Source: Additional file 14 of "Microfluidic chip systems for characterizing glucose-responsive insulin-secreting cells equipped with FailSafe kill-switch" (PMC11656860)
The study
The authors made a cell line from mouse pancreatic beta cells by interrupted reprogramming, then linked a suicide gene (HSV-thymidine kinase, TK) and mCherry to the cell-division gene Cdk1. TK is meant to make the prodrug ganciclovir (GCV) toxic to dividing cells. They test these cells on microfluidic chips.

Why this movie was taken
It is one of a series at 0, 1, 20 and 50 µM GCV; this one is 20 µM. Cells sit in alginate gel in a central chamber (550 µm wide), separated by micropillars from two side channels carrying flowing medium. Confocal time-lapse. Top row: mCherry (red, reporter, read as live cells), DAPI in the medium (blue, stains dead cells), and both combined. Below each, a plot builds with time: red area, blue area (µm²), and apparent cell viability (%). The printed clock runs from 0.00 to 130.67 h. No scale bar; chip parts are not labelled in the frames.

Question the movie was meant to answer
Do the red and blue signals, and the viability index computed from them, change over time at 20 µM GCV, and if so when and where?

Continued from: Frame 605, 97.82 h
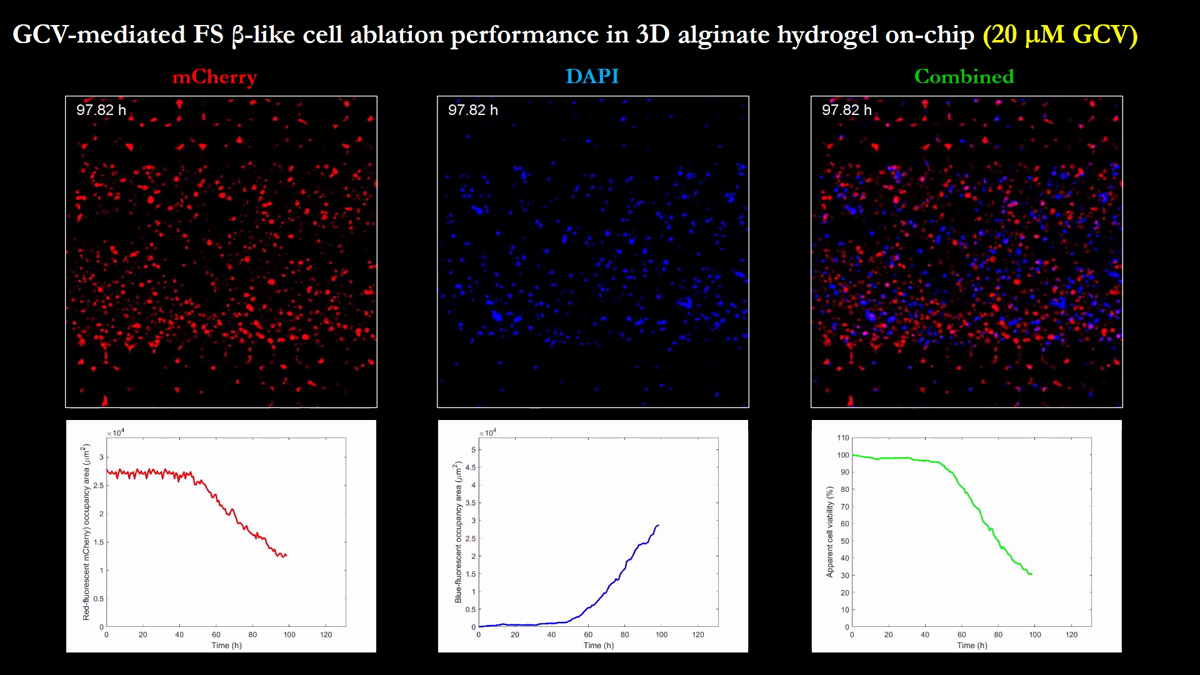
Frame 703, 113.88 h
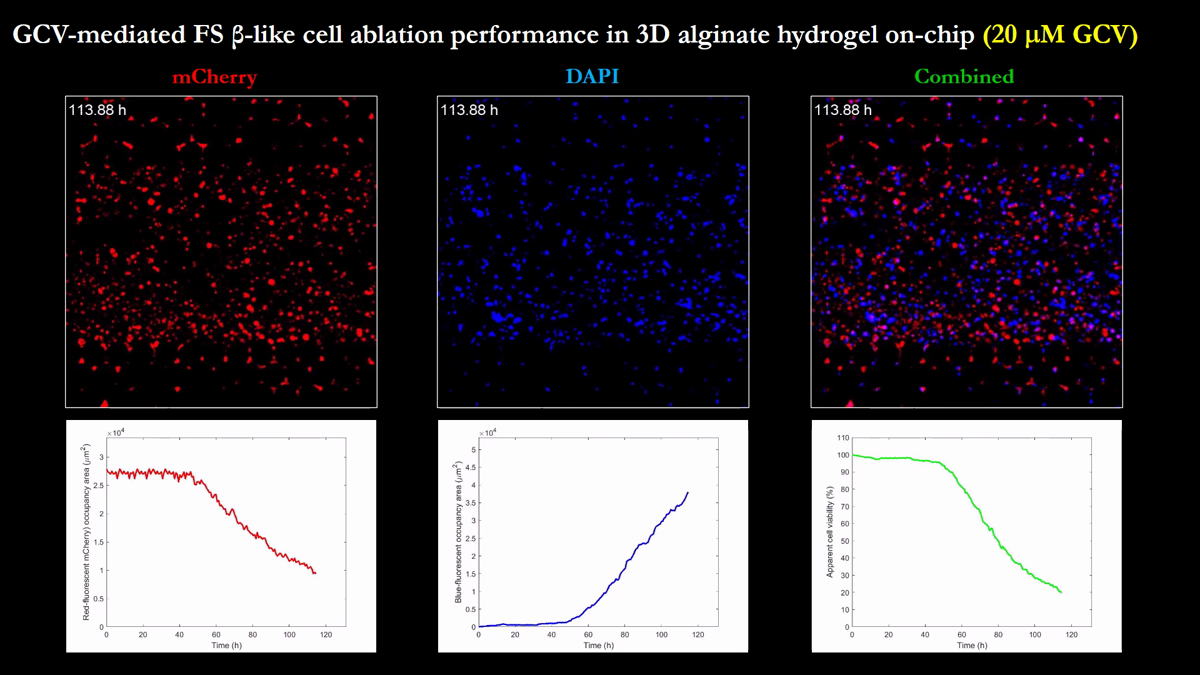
Killing continues without levelling off, and more cells outside the central band now take up DAPI as well. Plotted mCherry area falls from about 1.27 to 0.95 × 10⁴ µm², roughly 2% per hour, so a steady per-cell risk still fits the plot. In the displayed images the fall is smaller, under a tenth, so the rate depends on how the cells were thresholded. DAPI area climbs from about 2.9 to 3.8 × 10⁴ µm², and apparent viability reaches about 20%.

DAPI gain is now about three times plotted mCherry loss, and DAPI area exceeds the entire starting mCherry area by more than a third. Double counting cannot explain that on its own: stained nuclei must occupy more area than the mCherry-positive cells they replace, or cells too dim to count in mCherry are also dying. The latter could reflect low-Cdk1 cells, and so deaths not caused by TK. Many objects carry both signals, about 45% of those with mCherry against roughly 24% expected by chance, so dye entry now often precedes mCherry loss.

About two-fifths of the mCherry objects between the pillars are now double-positive, so the cells there are dying as well, later than those in the band. The gel drifts only a few micrometres more, so most of this change is not cells sliding past one another.

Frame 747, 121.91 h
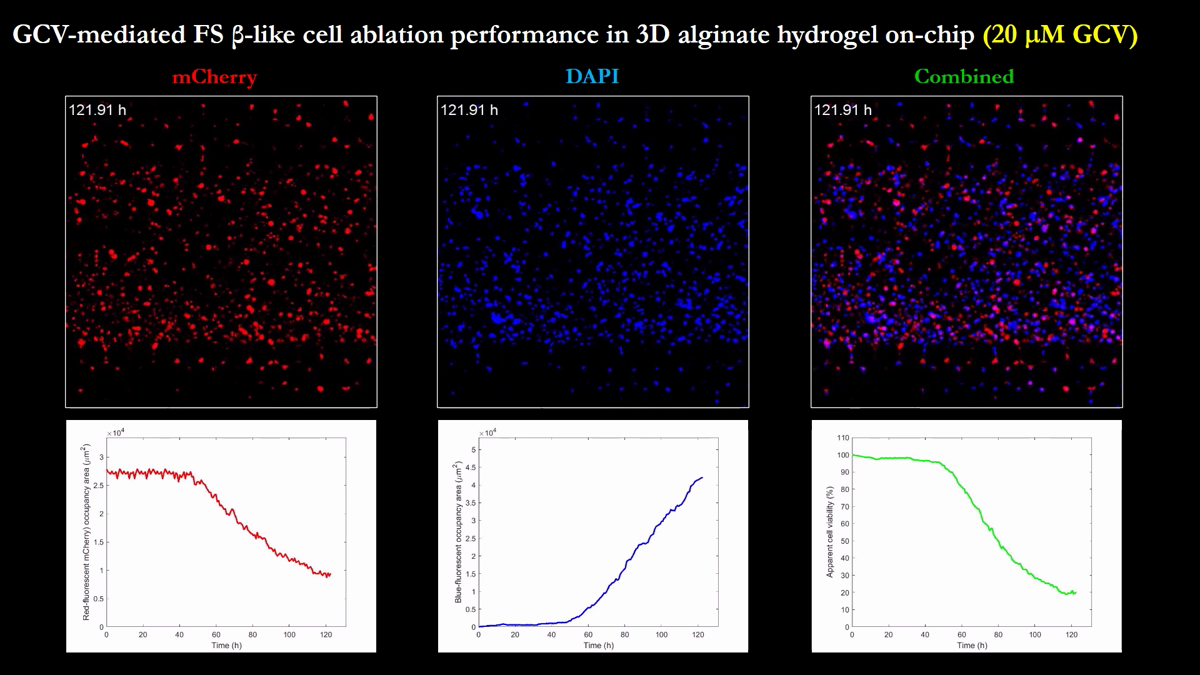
The cells are still losing membrane integrity. Plotted DAPI area climbs from about 3.8 to 4.2 × 10⁴ µm², near its earlier pace, and flattens only in the last hour or two. The images show more: detectable stained nuclei increase by more than a quarter, so the plot probably merges or misses some of the newest ones. Plotted mCherry area eases to about 0.9–0.95 × 10⁴ µm², within its flicker after about 118 h, and viability hovers near 20%. Bright mCherry area in the images still falls by about a tenth, so the flattening is not yet evidence for a slow-cycling or GCV-tolerant remainder.

The residual mCherry area is not all healthy cells. About 63% of mCherry-positive objects now also carry DAPI, nearly twice the share expected by chance, both in the central band and between the pillars, so those cells are probably dead or dying with reporter retained.

Many small DAPI spots appear between about 119 and 122 h, most densely along the margin the gel has been pushed toward. During this time the gel swings several micrometres further and back, so a change in the cells imaged contributes. The spots largely remain after it returns, however, and most stand where faint DAPI was already present. Nuclei still loading dye, and some new deaths, are therefore also likely.

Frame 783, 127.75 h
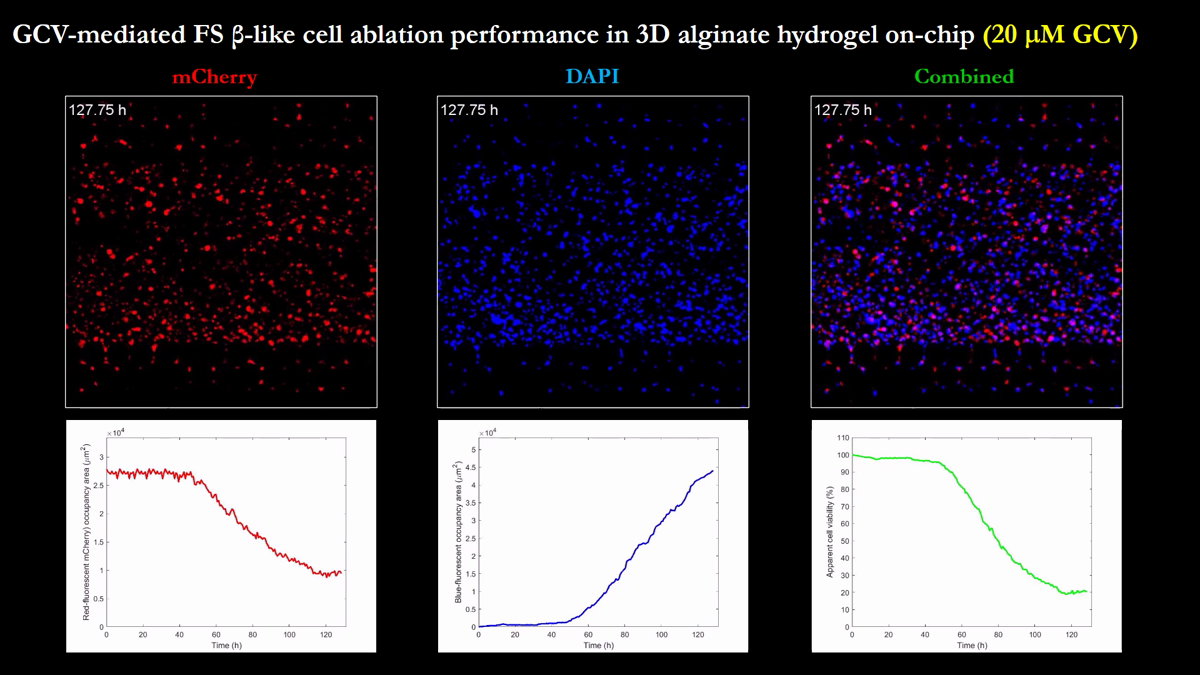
Cells keep admitting DAPI, and the measured areas understate it. Plotted DAPI area rises only from about 4.2 to 4.4 × 10⁴ µm². In the images stained nuclei increase by about a fifth and their area by about a third, throughout the central band and most densely along the margin the gel was pushed toward. Nuclei already bright earlier have brightened only slightly, so most of this is newly visible or previously faint nuclei.

Plotted mCherry area stays at 0.9–0.95 × 10⁴ µm², with no net loss for about ten hours. The images disagree: bright mCherry area falls by roughly a sixth, and the cells between the pillars lose about a quarter of theirs. Whether the earlier loss of about 2% per hour has really stopped therefore cannot be decided from the plot.

The plotted plateau also need not mean tolerant survivors. About four-fifths of mCherry-positive objects, including more than half of those in the flanks, now contain DAPI, about twice what random overlap would give. Much of the residue is therefore probably dead cells retaining reporter in the gel. Apparent viability near 20–21% shows neither recovery nor a true surviving fraction. The plotted areas themselves would give nearer 18%, so the index no longer follows exactly from mCherry over mCherry plus DAPI area.

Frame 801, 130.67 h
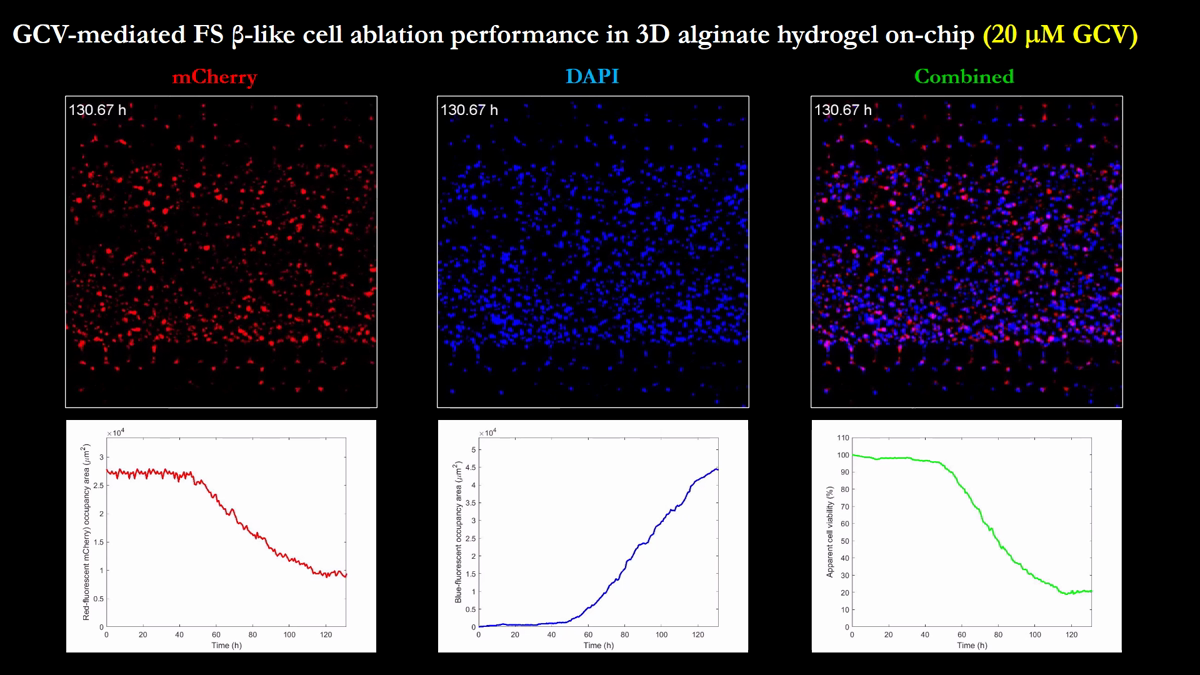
The cell population changes only slightly over these last three hours. Most nuclei and mCherry-positive cells stay in place. Plotted DAPI area adds little before levelling near 4.45 × 10⁴ µm², but in the images nuclei keep filling in, with about 4% more countable and about 14% more stained area. Dye entry is therefore not shown to have ended. mCherry area flickers around 0.9.

Overall, the cells show a lag of about two days and sustained asynchronous loss from about 50 to 116 h. The mCherry plot then levels at a third of its start, while the images still show more DAPI. Cells between the pillars first gained mCherry, then lost it and became DAPI-positive late. Death fills the central band without an advancing front from the channels. This fits slow, replication-dependent GCV killing. The companion chip without GCV ends near 97% viability, so general culture stress does not explain it, but assigning it to TK needs cells lacking TK: GCV alone killed cultured neural progenitors at around 12 µM [PMC8834506].

Plotted viability is about 20–21%, but these areas give nearer 17%, so mCherry over mCherry plus DAPI area still does not fit exactly. About 80% of residual mCherry-positive objects contain DAPI, so a fifth surviving is not shown. Nor is complete ablation, since some objects carry only mCherry.

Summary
Beta-like cells in alginate carry TK and mCherry linked to Cdk1, so cycling cells should activate GCV, incorporate it during DNA replication and die. DAPI then reports membrane failure. For about two days the population stayed largely intact: plotted mCherry area flickered near 2.7 × 10⁴ µm², with scattered DAPI-positive nuclei from about 24 h, while cells between the pillars gained mCherry to 1.5–2 times its starting area. From about 50 h, cells lost mCherry and admitted DAPI asynchronously. Plotted mCherry area reached about 1.4 × 10⁴ µm² at 89 h and 0.95 at 114 h, then levelled near 0.9 from about 118 h. DAPI area rose from about 0.18 × 10⁴ µm² at 49.64 h to about 4.45 at the end. The plot slows late, but the images show stained nuclei still increasing. Death spread through the central band without a front from the channels, and flanking cells became DAPI-positive later. The gel bowed sideways by some tens of micrometres, mostly between 89 and 100 h, carrying the cells with it. The lag and staggered deaths fit replication-dependent toxicity, but the movie shows neither S phase nor DNA damage.

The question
Yes, both signals and the index change, and the movie answers when and where clearly. Viability is about 94% at 49.64 h, 37% at 89.06 h and 20% at 113.88 h, then stays near 20–21% to 130.67 h. Comparing 0.00, 49.64 and 89.06 h shows the lag and the loss; 113.88 and 130.67 h show the plotted mCherry plateau while DAPI still rises. Change is concentrated in the central band and reaches the flanks later. The movie only partly answers how many cells survive, because many objects carry both signals, areas are not cell counts, and plotted areas and images diverge late. The companion chips end near 97% (0 µM), 53% (1 µM) and 15% (50 µM), and decline earlier at higher dose, which supports GCV as the cause. There is one movie per dose, and starting density differs. TK is not isolated: in other cells GCV killed without TK at around 12 µM [PMC8834506], so cells lacking TK at 20 µM are needed.

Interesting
1. Plotted DAPI area ends about 65% above the starting mCherry area (certain from the plots). Stained nuclei may spread, or mCherry-dim cells may die too, from general stress, TK-independent GCV toxicity or phosphorylated GCV passing from contacting neighbours. Label every nucleus at the start, track cells singly, and add TK-negative cells with and without GCV and with gap-junction block.

2. By the end about 80% of mCherry-positive objects contain DAPI, against about half expected from random overlap (fairly sure). Dying cells may retain reporter in the gel, so the plateau need not mean tolerance. Optical sections with an esterase live dye, then GCV washout and regrowth, would separate corpses from survivors.

3. The gel bows between fixed pillars (certain), and mCherry persists best only at the margin it is pushed toward, not at the opposite one (fairly sure). Bowing may carry, crowd or refocus cells, so position is not a clean test of drug access. Monitor channel pressures, add fixed beads to the gel, and map death per tracked cell at 0 and 20 µM with EdU and hypoxia probes.

